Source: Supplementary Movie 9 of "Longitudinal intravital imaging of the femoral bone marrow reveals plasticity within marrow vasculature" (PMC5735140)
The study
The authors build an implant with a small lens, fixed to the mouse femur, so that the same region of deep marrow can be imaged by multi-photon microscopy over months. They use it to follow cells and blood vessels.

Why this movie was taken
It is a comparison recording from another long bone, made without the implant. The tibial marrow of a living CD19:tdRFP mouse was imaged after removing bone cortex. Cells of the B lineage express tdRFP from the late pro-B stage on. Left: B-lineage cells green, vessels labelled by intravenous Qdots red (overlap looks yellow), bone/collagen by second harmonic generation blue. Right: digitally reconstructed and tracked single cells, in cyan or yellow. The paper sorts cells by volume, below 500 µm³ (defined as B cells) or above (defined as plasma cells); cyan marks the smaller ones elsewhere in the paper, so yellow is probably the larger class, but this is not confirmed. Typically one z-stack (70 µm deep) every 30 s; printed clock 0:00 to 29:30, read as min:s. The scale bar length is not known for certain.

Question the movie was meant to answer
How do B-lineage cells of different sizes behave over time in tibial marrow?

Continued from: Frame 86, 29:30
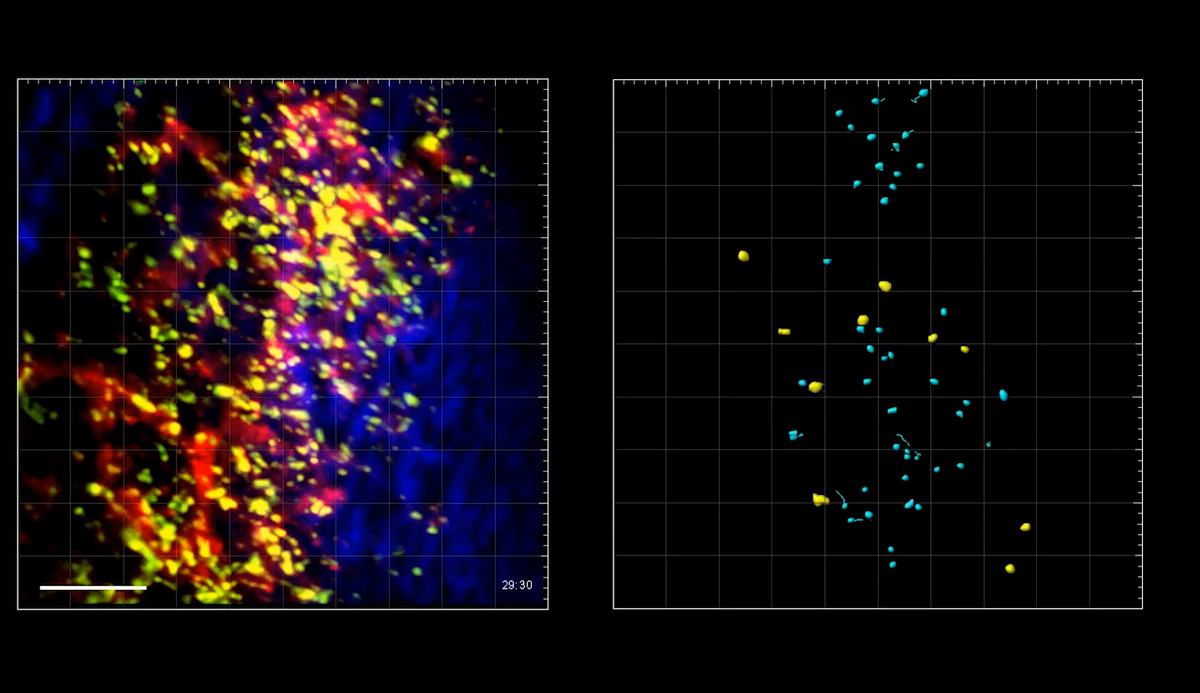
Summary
In the tibial marrow of this mouse, B-lineage cells crowd among Qdot-filled sinusoids beside collagen-rich bone. Most hold position from 0:00 to 29:30, while a minority of small cells crawl in bouts. Individual small cells step and pause until 6:30, and some then travel persistently, turning in different directions, until about 10:30. A lull by 16:00 gives way to three cells heading toward bone between 17:30 and 20:00, which stop or leave the reconstruction soon after. A last winding bout runs from about 25:00 and fades by 29:30. Steady neighbours make sideways tissue drift unlikely, so this is probably actin-driven crawling, started and stopped by changing adhesion or chemokine sensing. The same ten presumed plasma cells stay in place throughout, probably held by niche contacts; in other work on mouse tibia, deleting Cxcr4 makes plasma cells leave the marrow (PMC11186632). Over the half hour collagen signal slowly strengthens within the band while tdRFP cells come into view in the outer marrow. Matrix cannot re-form so fast, so the tissue probably settles slowly in depth. Slow Qdot trends may share that cause, but abrupt local rises and falls (4:00, 10:00, 20:00, 29:00) come without a jump in tdRFP cells and suggest uneven perfusion.

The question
The movie answers this partly. Small B-lineage cells, presumably B cells, include an intermittently motile minority (2:30, 8:00–10:30, 17:30–20:00, 25:30–28:00): in any 2.5 min at most six of about forty move by nearly a cell width, and during lulls almost none. All ten presumed plasma cells keep their positions at 0:00, 6:30, 16:00, 24:00 and 29:30, with only small shifts or outline changes. Mobility therefore differs by a motile fraction, and stillness alone does not identify a plasma cell. Nor must every plasma cell be still: longer imaging of the tibia in the same reporter mouse found about 38% of large cells migratory (PMC11466647). Volume is a fair marker, since 96% of tdRFP cells above 500 µm³ also carried a Blimp1 reporter there. Limits are the colour code, inferred from size here, ten large cells, one field, many unreconstructed cells, slow depth change and tracks lost with unknown fate. Thirty minutes cannot establish long-term residence.

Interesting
First, motility passes between small cells and within one cell: quiet cells start, travellers halt, and headings vary. One upper-band cell steps, rests and then travels, and another moves away from bone and later returns. This could mean that many cells share a switchable search state. I am fairly confident of the bouts, less of the mechanism. Longer tracking with CXCR4 or VLA-4 blockade would test whether chemokine sensing or adhesion sets pause length.

Second, two presumed plasma cells lie apart from the main band, over the collagen signal, and never move. They may occupy small marrow pockets or channels at the bone surface, but stacked depth could merely superimpose them on bone. Their position is clear, their niche uncertain. Depth-resolved sections with CD138 and stromal or vessel staining would decide.

Third, a tdRFP- and Qdot-overlapping body appears near an outer sinusoid at 26:30, becomes round by 28:00 together with a smaller second one, and both persist to 29:30. They could be cells rounding up to divide or die, cells arrested in a vessel, cells that have taken up Qdots, or superimposed signals. Confidence is low; spectral unmixing, an endothelial label, a nuclear marker and longer, faster imaging would separate these.

